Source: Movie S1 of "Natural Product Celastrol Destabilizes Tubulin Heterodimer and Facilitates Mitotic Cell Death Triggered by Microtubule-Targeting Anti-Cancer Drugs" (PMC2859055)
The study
The authors test what Celastrol does to cells, using migration assays, live imaging of dividing cells and biochemistry, and compare it with inhibitors of other known pathways.

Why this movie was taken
It appears to be the reference movie, without Celastrol, for the comparison with the Celastrol-treated cells of Movie S2; whether the vehicle DMSO was added is not stated for this file. Neutrophils freshly purified from human peripheral blood are filmed in an EZ-taxiscan chamber, assembled with a silicon chip 260 µm wide and 4 µm thick. Cells (3000 per well) were loaded into the lower chamber and 1 µl of fMLP (100 nM final), the attractant under test, was added to the upper chamber. The view is transmitted light in a single panel, with no fluorescent marker. The methods give one image every 30 s for 20 min, but the file has about 51 distinct frames, so its exact duration is uncertain. No clock or scale bar is printed.

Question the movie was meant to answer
How do the neutrophils behave over time, in position, direction and speed, when fMLP is supplied from the upper chamber?

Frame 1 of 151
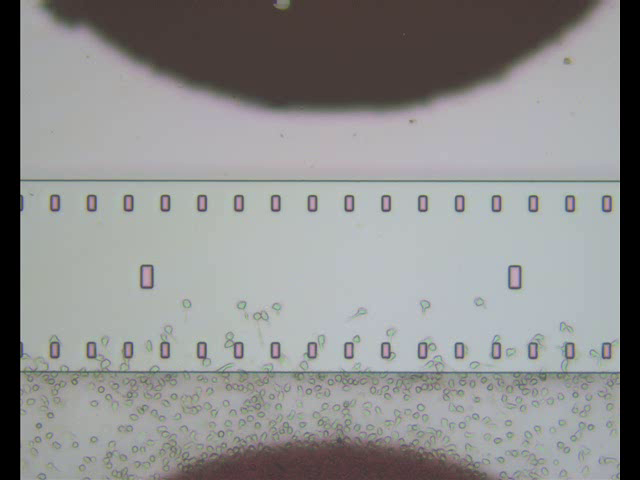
Human neutrophils are about to be tested for their ability to read a chemical gradient. They wait in the lower chamber, separated from the fMLP source above by a shallow terrace, and fMLP diffusing across it should form a gradient that rises toward the upper chamber. fMLP mimics the formylated peptides that bacteria release. From other work, it binds the receptor FPR1, and Gi signalling then drives PI3K and Rac to build branched actin at the front, while RhoA and myosin II contract the rear, or uropod. Neutrophils crawl this way in minutes, with weak, short-lived adhesions. The 4 µm gap is narrower than a resting neutrophil, so cells must deform to enter.

The response seems to have begun already. Most cells still crowd the lower chamber, many rounded and some elongated, and they are dense along the terrace edge. Several dozen have entered, and the leaders are roughly a third of the way across. Some of these are polarised, with a broad body toward the source and a thin tail trailing back, probably a stretched uropod or retraction fibre. The far side holds no recognisable neutrophils. A single frame cannot establish speed or separate directed migration from random spreading out of a crowded reservoir; later positions and tracks must.

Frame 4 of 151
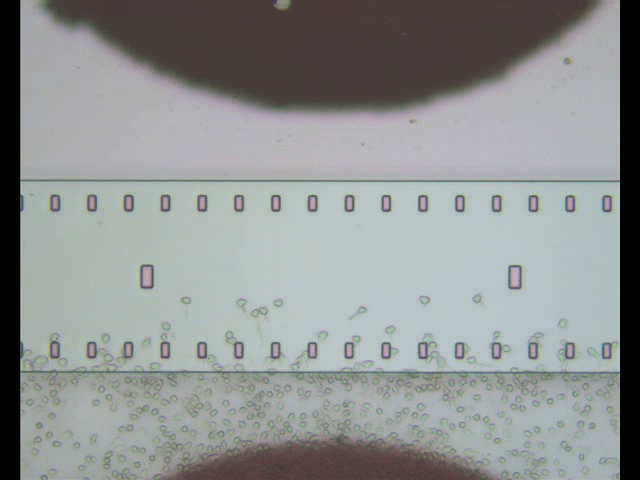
The leading neutrophils are now crawling up the expected fMLP gradient. In what amounts to one new image, most of the front-runners shift toward the source by about half a cell length or less, with little sideways movement. If the terrace spans the 260 µm chip width and images are 30 s apart, that is roughly 8–14 µm/min, plausible for neutrophils.

The advance is uneven: the cell with the oblique tail and the pair beside a support post hardly move. Uniform fluid flow would carry neighbours more equally, so active crawling fits better. One leader now trails a distinct tail, and the long tail behind a closely placed pair stays almost in place as their bodies advance, so its rear is probably still adhering while the front pushes on.

More neutrophils now occupy the strip just inside the terrace, so recruitment from the reservoir continues. One step favours directed migration, but persistence still needs longer tracks.

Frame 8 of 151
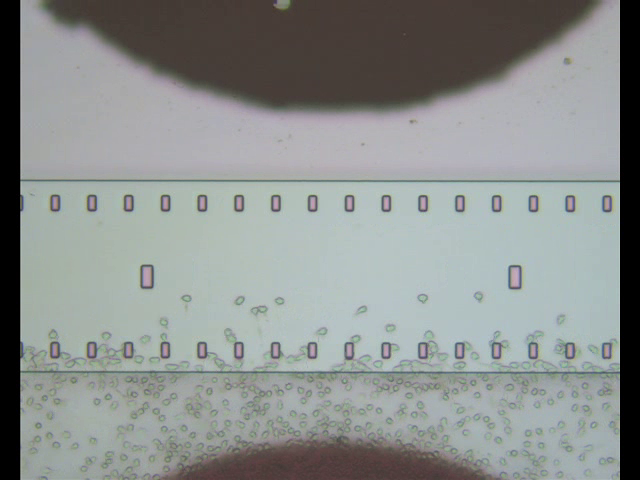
Neutrophils are now entering the terrace in a wave, and this recruitment outpaces the advance of the leaders. In one new image, many cells appear just inside the lower edge, where there had been gaps, and the crowding immediately behind that edge thins in places. Many look broad or elongated, as expected for cells squeezing into a 4 µm gap. Several lie along the edge, so their long axes do not yet show orientation toward fMLP.

The leaders still move mostly toward the source, but by only about a quarter of a cell length or less, roughly 2–7 µm/min on the earlier assumptions, slower than in the last step for many. Bulk flow strong enough to push in the newcomers should have carried them further, so active entry is more likely.

Rear release is catching up: the oblique tail has shortened sharply, probably through adhesion detachment and myosin II contraction. The long tail behind the pair has instead broken off, leaving a faint fragment in place, so part of that rear was probably shed as a membrane strand rather than pulled in.

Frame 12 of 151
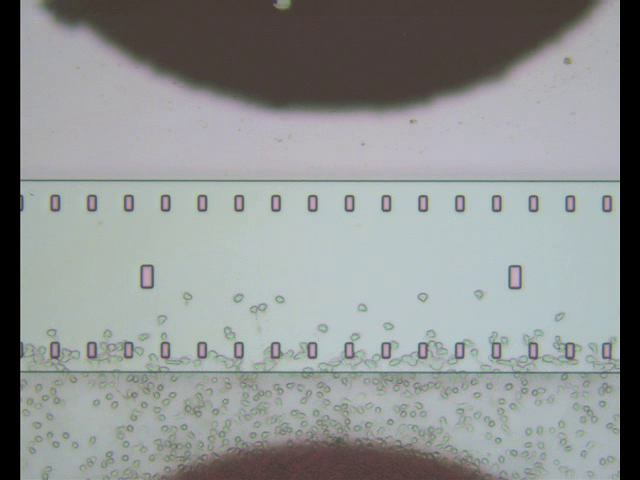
The newly entered neutrophils now outpace the leaders. In one new image, the band of cells lying along the terrace edge shifts toward the source, opening gaps behind it and packing closer to the first support posts. Its front moves about half a cell length, roughly 12–20 µm/min on the earlier assumptions, though individual cells are hard to follow in the crowd. Many are still broad or lie sideways, so their displacement points up the expected gradient more clearly than their shape does. Crowding from behind may add to their crawling.

The leaders stay slow, at about 3–7 µm/min, well below their first step. Nearly all still edge toward fMLP, with little sideways drift, so direction persists although speed has dropped. Several are compact with little or no tail, which suggests weaker polarity, perhaps from a pause between protrusions, partial receptor desensitisation or a gradient still forming; the movie cannot separate these. Such unequal movement again argues against uniform flow.

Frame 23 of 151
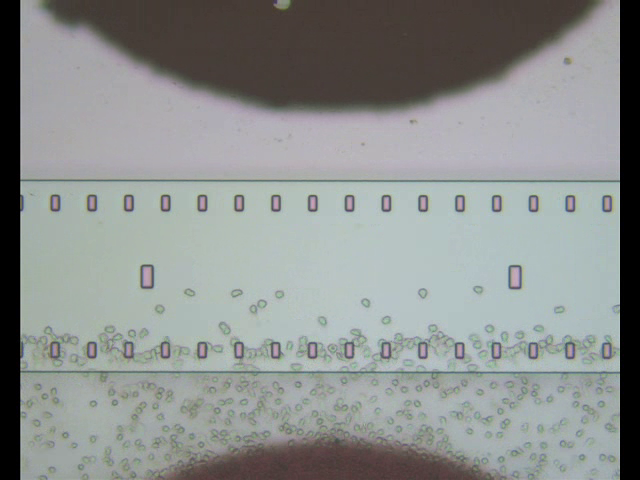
The neutrophil population is drawing together as followers gain on the leaders. Over about three new images, the crowded band climbs into and past the first support posts, roughly 10–15 µm/min on the earlier assumptions, while the frontmost cells make only about 4 µm/min and remain a little over two-fifths of the way across. Cells between these groups advance at intermediate speeds.

Nearly every trackable leader still gains ground toward fMLP, with only small sideways shifts, so direction now persists over several steps. One of the close pair hardly moves while its neighbour advances, another sign that flow is not carrying them.

Leaders are compact, some even wider across the gradient than along it, so their Rac-driven fronts are probably weak or poorly opposed by a contractile rear. Desensitisation or local gradient shape could explain this. Entry continues more thinly, leaving gaps behind the band. Crowding or LTB4 relay, known from other work, may help drive the band; neither is tested here.

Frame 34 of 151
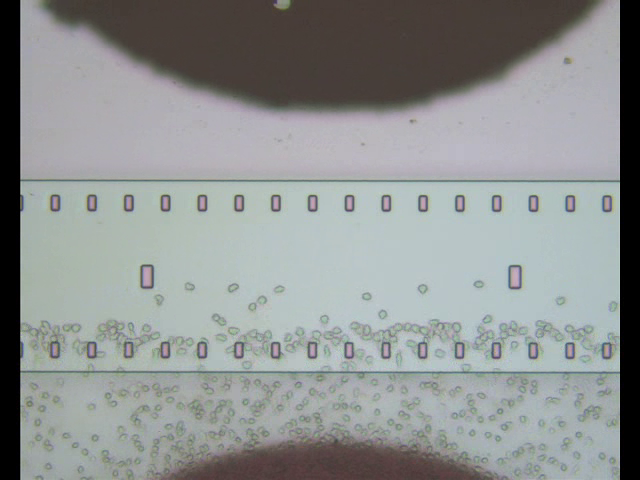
The entrants are now migrating as a loose front, and crowding from behind looks less able to explain it. Over three new images, the band clears much of the first row of posts and, in places, arches above gaps where few cells remain to push it, although neighbours within it may still jostle. Its upper edge advances at roughly 7–11 µm/min on the earlier assumptions, against 4–6 µm/min for most leaders, which are now about 45% of the way across. Some cells in between make about 7 µm/min.

No tracked leader reverses, and sideways drift stays small, so direction persists despite low speed, as expected if receptor sensing continues while the motor response is weak. Polarity is not lost everywhere: one leader tapers rearward, another shows a short tail, and several followers behind the band now stretch along the expected gradient, unlike the earlier sideways entrants.

Entry is now sparse. Many cells remain in the reservoir, but the crowd that first lay along its edge has thinned to about half, so the wave probably drew on cells already waiting there. The most responsive neutrophils may also have entered first, or the gradient may be shallow in the chamber.

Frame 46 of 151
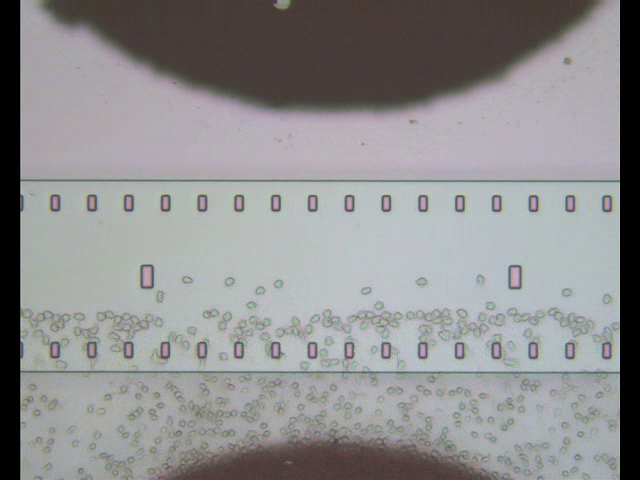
The neutrophil front is levelling as slower stretches of the band catch up. Over three new images, its upper edge forms a more even line beyond the first posts, advancing at roughly 9–12 µm/min on the earlier assumptions, so it has not slowed. Most leaders make about 5–6 µm/min, slightly more than before, and are just short of halfway, so the gap keeps closing. Speed therefore does not simply fall with distance or time since entry; the early entrants are the slow ones. Partial receptor desensitisation, weak polarity or local gradient shape could each explain this; the movie cannot separate them.

Direction holds better than speed: tracked leaders still gain ground toward fMLP. Two neighbours veer sideways toward each other while climbing, which flow would not readily produce. One formerly wide leader narrows along the gradient and gains a short rear extension, suggesting that a compact cell can repolarise.

Behind the band, more pale, elongated or spread cells now occupy the strip inside the terrace, so the reservoir is still supplying entrants and the most responsive cells were not its only source.

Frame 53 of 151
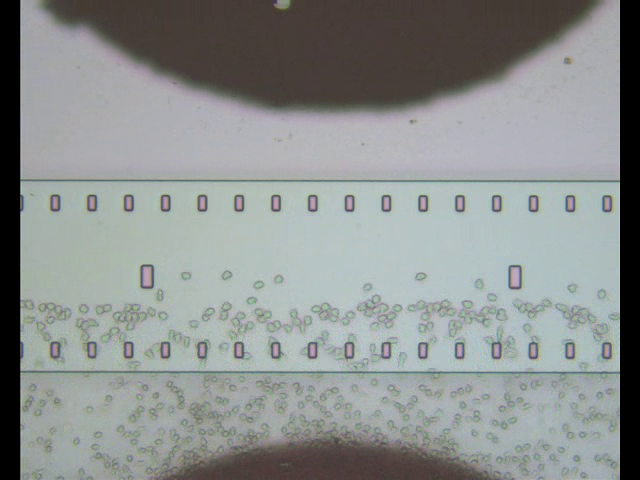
The neutrophils keep climbing at a steady pace, which gives no sign of a slowdown with distance or time. Over about two new images, most leaders gain roughly 5–9 µm/min on the earlier assumptions, a little more than before for some, and the band's upper edge about 10–13 µm/min, so the gap still narrows. Progressive receptor desensitisation fits this poorly; fluctuating protrusion or a still-changing gradient could explain the small gains, although two steps are few. The foremost leaders are now level with the midpoint of the terrace.

The band is also breaking into clusters separated by gaps, as expected if cells crawl at their own speeds, perhaps with brief contacts between neighbours.

One leader, beside a large post, is the first to slip back, by about half a cell length. It drops in the first step, then holds its place while stretching along the gradient. Its front has probably collapsed toward an adherent rear, a local failure of protrusion that flow toward the source would not produce.

Behind the band, pale elongated cells still work past the first posts, so recruitment continues.

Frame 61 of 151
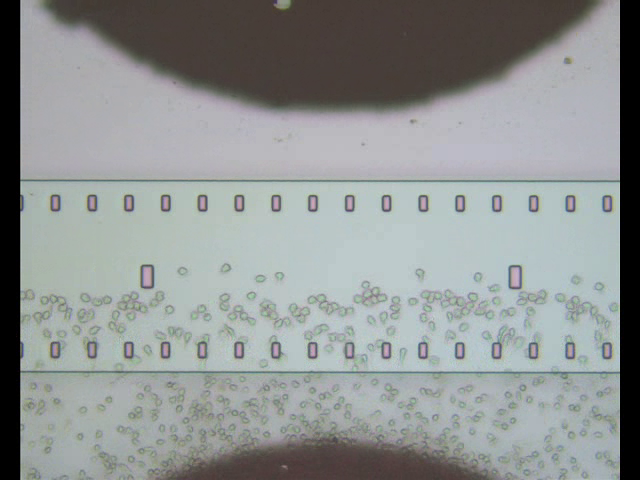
The foremost neutrophils have now crossed the midpoint of the terrace, still heading for the fMLP source while their followers absorb some slower leaders. Over about two new images, leaders gain roughly 2–10 µm/min on the earlier assumptions, against 10–14 µm/min for the band's upper edge, so last interval's pace largely holds. This argues against steady, irreversible desensitisation.

The leader that slipped back has recovered: it climbs about 9 µm and now lies slightly ahead of where it began to retreat. Its lost front was therefore temporary, and its sense of direction survived.

One formerly wide leader moves its body slowly but narrows along the gradient and shows a short rearward tail. It has probably rebuilt a single front and contractile rear, so repolarising can precede renewed advance. Another slow leader is being overtaken by a tight cluster; whether those cells adhere, signal or simply converge is unclear.

Behind, cells spread out beyond the first posts, many stretched toward the source. One pale elongated cell between posts scarcely advances, so alignment alone does not guarantee movement; its rear may be held by adhesion.

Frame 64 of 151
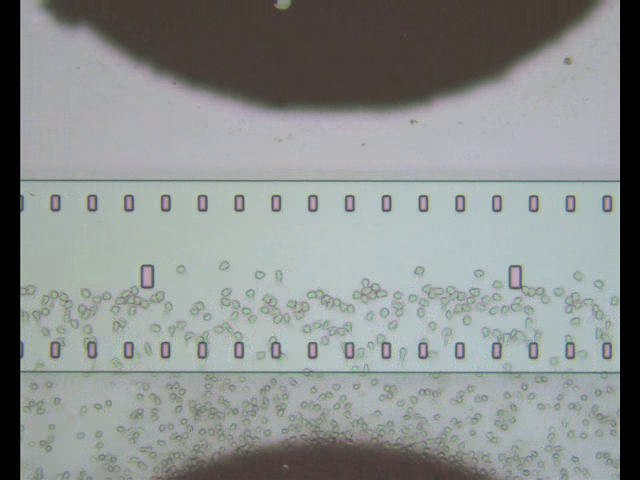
The neutrophils take another step toward the fMLP source, and cells stretched in the previous image now pull their rears in. In this one new image, a foremost cell loses its trailing tail as its body moves up about 4 µm, probably because its uropod adhesions let go and myosin II contracts the rear. Elongated cells beside a first-row post also appear shorter and rounder. Crawling thus seems to alternate between stretching and rear release.

On the earlier assumptions, most leaders gain about 5–11 µm/min and much of the band's edge about 12–15 µm/min, so the gap keeps closing. The tight cluster makes only about 6–8 µm/min; contact may slow its members or slow cells may simply collect there. One leader narrows along the gradient without clear advance, and the pale elongated cell between posts stays put, again showing that shape and movement can separate.

The leader that had slipped back near the large post keeps climbing, at about 10 µm/min, so its recovery is sustained.

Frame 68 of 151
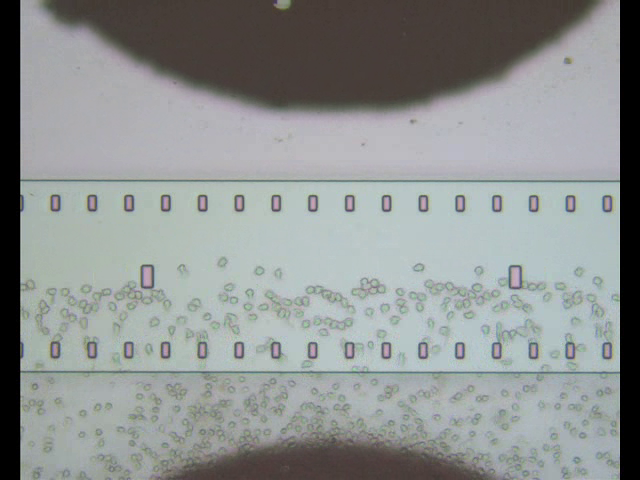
The neutrophils keep climbing toward the fMLP source, mostly by renewed forward steps of individual cells. In this one new image most leaders gain about 7–11 µm/min on the earlier assumptions, and parts of the band's upper edge about 12–16 µm/min, so the followers still close in. One leader hardly advances but changes outline, and another stays broad across the gradient while climbing, so body shape is a poor guide to speed.

Stretch and recovery continue at the same time in different cells. A stretched leader shortens as its body rises, consistent with rear release, while a cell just above a first-row post now stretches along the gradient, perhaps because its rear is still held. The tight cluster rearranges: its foremost cell pauses while a neighbour draws level, so its members still move separately.

The leader that had slipped back near the large post climbs on without veering, while a follower below it swings toward that post as it rises. Another neutrophil clears the terrace edge, so recruitment continues slowly. The pale elongated cell between posts does not hold its ground: its front draws back by about 6 µm toward the still-anchored rear, another protrusion that collapsed.

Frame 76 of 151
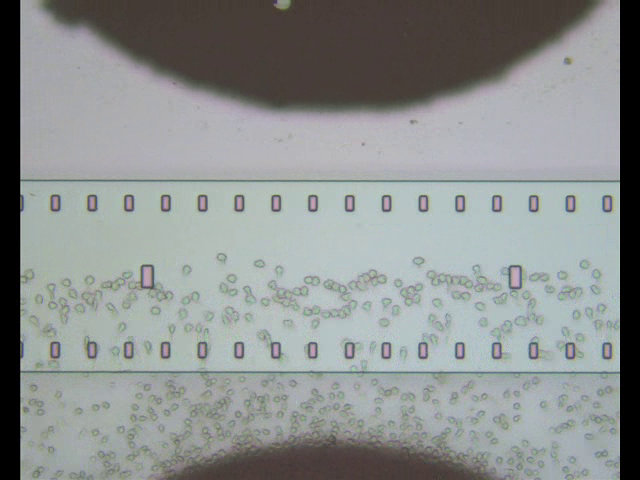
The neutrophil band has now carried its upper edge to about the middle of the terrace, drawing close behind the slowest leaders. Over about two new images, much of this edge gains roughly 12–14 µm/min on the earlier assumptions, against 5–10 µm/min for most leaders. One leader only drifts sideways and another hardly advances, so the gap closes mainly because early entrants remain slow.

The tight cluster opens into an oblique row as its members climb, which suggests loose contact rather than firm adhesion. Many followers now lie in rows across the expected gradient, enclosing a cell-free space, rather than in head-to-tail streams along it. This gives no visual support to relay-type streaming, although LTB4 could still act diffusely. Cells with similar entry times and speeds could form such rows independently.

Behind them, several stretched cells near the first posts become more compact as others elongate, consistent with unsynchronised rear release. A few entrants still straddle the terrace edge, so recruitment remains sparse.

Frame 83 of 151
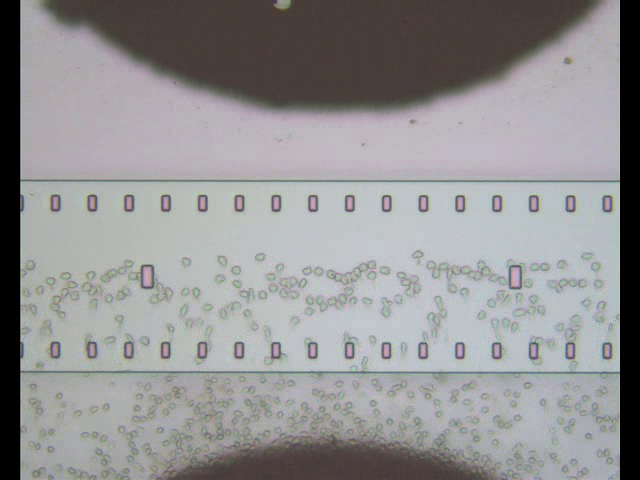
The neutrophil band has now carried much of its upper edge past the middle of the terrace, and the early leaders are becoming part of it. Over about two new images, many band cells gain roughly 11–15 µm/min on the earlier assumptions, against 8–12 µm/min for several leaders. The previously foremost cell gains no ground, slips back slightly and stretches along the gradient, so others take the lead. Its front probably stalled or retracted while its rear stayed attached.

The row below the cell-free space climbs faster than the row above, narrowing the space, then breaks apart. This supports loose, independent crawlers rather than a cohesive sheet. One cell in the band trails a long, thin tail as its body advances, so its uropod probably has not let go.

Below, several stretched followers form a short file along the gradient, a small exception to the sideways rows. LTB4 relay could produce it, but so could independent cells entering through the same gap between posts.

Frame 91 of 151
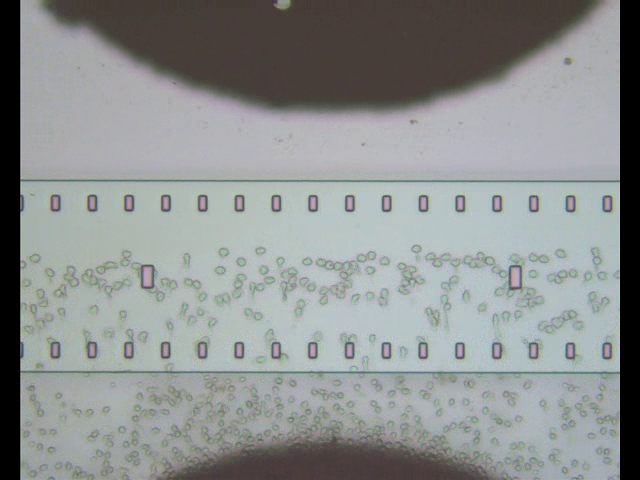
The neutrophils now travel as one broad, loose population, with early leaders and band moving at similar speeds toward the fMLP source. Over about two new images, several leaders gain roughly 8–11 µm/min on the earlier assumptions and much of the band 10–14 µm/min, and the foremost cells are nearly two-thirds of the way across. This late pace suggests that earlier slowness was mostly reversible, whether in the cells' motor response or in the gradient around them.

The long tail in the band has gone while its row climbs, consistent with uropod release. Elsewhere a leader beyond a large post stretches and gains only a few micrometres, and a follower draws out a long tail near a first-row post, probably because its rear still adheres.

The short file of followers separates: some climb ahead while a stretched pair lags. This weakens the case for stable head-to-tail streaming, although transient LTB4 signalling remains possible. Recruitment stays sparse despite the full reservoir.

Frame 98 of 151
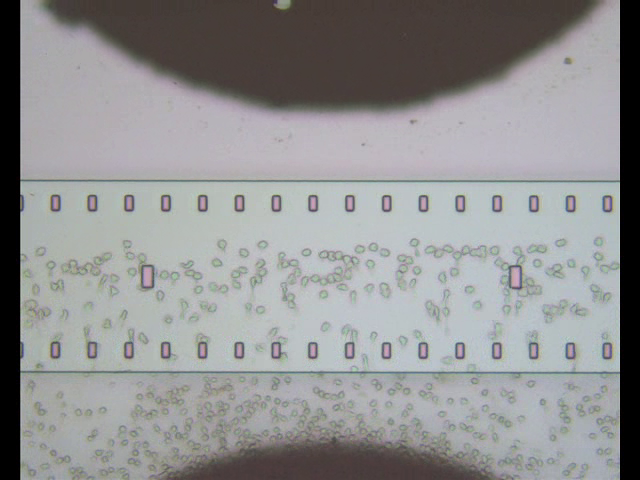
The neutrophil population keeps its pace toward the fMLP source, while a few stretched cells fail at the front rather than releasing their rear. Over about two new images, most leaders gain roughly 8–15 µm/min on the earlier assumptions and the band's upper rows about 11–14 µm/min, so both groups now crawl alike and the foremost cells are about two-thirds of the way across.

The follower drawn out near a first-row post first lengthens obliquely, then appears as a compact body close to the post. The stalled leader beyond the large post also loses its forward extension, slipping back slightly. In both, protrusion has probably collapsed while rear adhesions held, so stretching can resolve by retreat as well as by uropod release.

The pale elongated cell long held between two posts shows the other outcome: it rounds up and climbs about 14 µm to clear them, so its rear has probably let go at last. Another long-tailed follower below the band gains only a few micrometres, again probably anchored behind. Two pale cells now lie inside the terrace edge, so recruitment continues, although a thin entrant stretched across the strip below the posts barely moves.

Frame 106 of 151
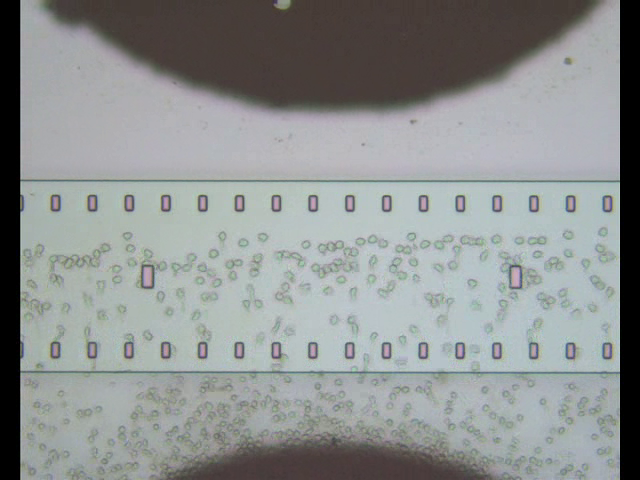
The neutrophils now advance toward the fMLP source along a more even front, because the band's upper rows have almost caught the early leaders. Over about two new images, most leaders gain roughly 7–12 µm/min on the earlier assumptions and parts of the upper row 11–14 µm/min. The foremost cells are just over two-thirds of the way across. Direction remains consistent, although one leader moves sideways about as far as it climbs, which uniform flow would not explain.

Anchored cells again resolve differently. The long-tailed follower below the band loses much of its forward extension and its body probably slips back, while its neighbours climb, suggesting front collapse against a held rear. Another follower climbs above a first-row post while still trailing a tail.

More broad, pale cells now lie just inside the terrace, and one has reached the first posts, so recruitment has picked up slightly. They are probably flattened by the narrow gap. The cell that had freed itself from between two posts now pauses just above them, and the thin entrant below remains almost fixed, so release does not guarantee sustained crawling.

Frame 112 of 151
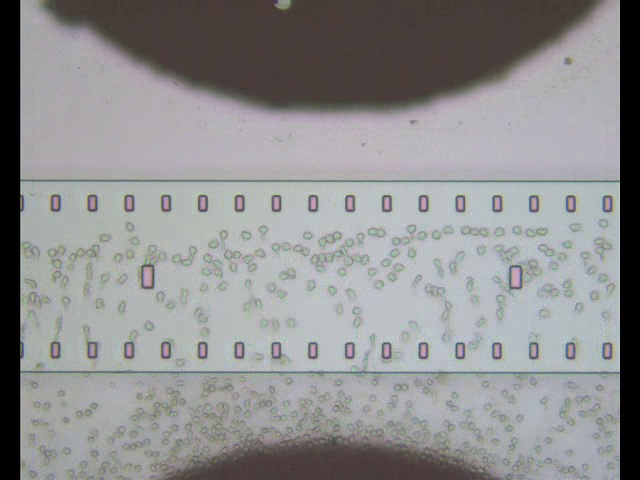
The neutrophils keep a steady course toward the fMLP source, and the foremost are now just over three-quarters of the way across. Over about two new images, most leaders gain roughly 9–13 µm/min on the earlier assumptions and the band's upper rows about 10–14 µm/min, so in places early entrants and followers share one nearly straight front. One early leader hardly advances while its neighbours pass or approach it, again placing the variation in individual cells.

The followers look different: more are drawn out along the expected gradient, while the front cells remain compact. Their fronts are probably extending faster than their uropods detach. In the lower half of the terrace, pale cells that had been near the first posts climb and line up behind a tailed cell in a long, thin file. LTB4 relay could form it, but so could cells entering by the same gap or contacting a trailing tail. Recruitment remains sparse.

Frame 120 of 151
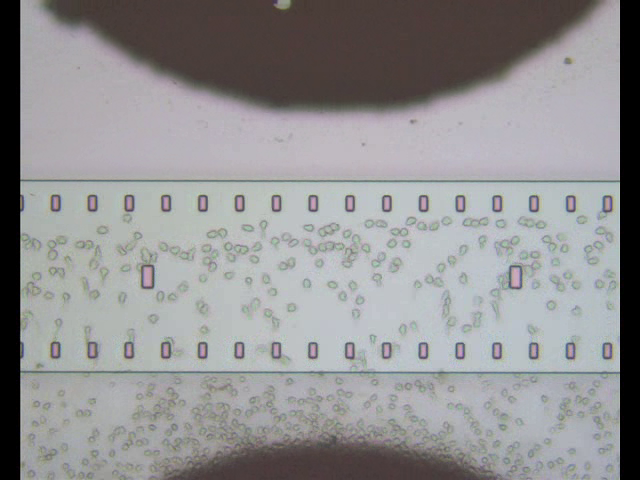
The neutrophils still read the fMLP gradient well close to its source. Over about two new images, most front cells gain roughly 9–14 µm/min on the earlier assumptions, with little sideways drift, and the foremost, about four-fifths of the way across, are reaching the last row of posts. Receptor occupancy should be highest here, so the lack of slowing suggests that saturation or desensitisation is not yet limiting them.

The followers remain less even. The long file advances slowly and becomes shorter while cells ahead of it scatter, which fits temporary crowding better than a stable relay stream. Below a large post, one cell climbs with a long, thin tail, so its uropod probably still adheres.

At the terrace edge, a drawn-out entrant resolves into a small body beyond the first posts and a broader clump behind; these were probably separate cells lying end to end. Neither then moves far, so entry remains slow.

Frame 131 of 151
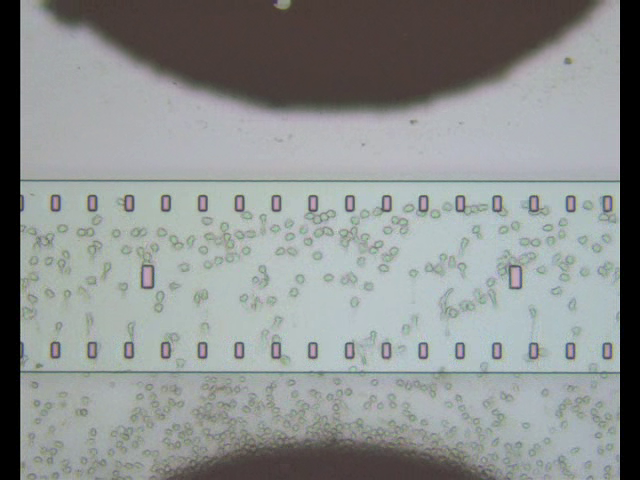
The leading neutrophils are now passing between the last posts, still moving toward the fMLP source without visible slowing. Over about three new images, many front cells gain roughly 10–14 µm/min on the earlier assumptions, and the foremost are nearly nine-tenths of the way across. Their receptors evidently still discriminate direction at this end of the terrace, but none has clearly crossed its far edge.

Followers show how the rear can lag. Near a first-row post, one body climbs about 20 µm while a long, thin tail still reaches back to the post. A slower cell higher up leaves a faint strand. Both suggest rear membrane still held by adhesion, as a stretched uropod or retraction fibre.

The lower file bends into an oblique chain as cells beside it converge, with one member strongly stretched. Contact or local LTB4 could contribute, but so could unequal crawling speeds. New cells have also entered near that post, so recruitment continues sparsely.

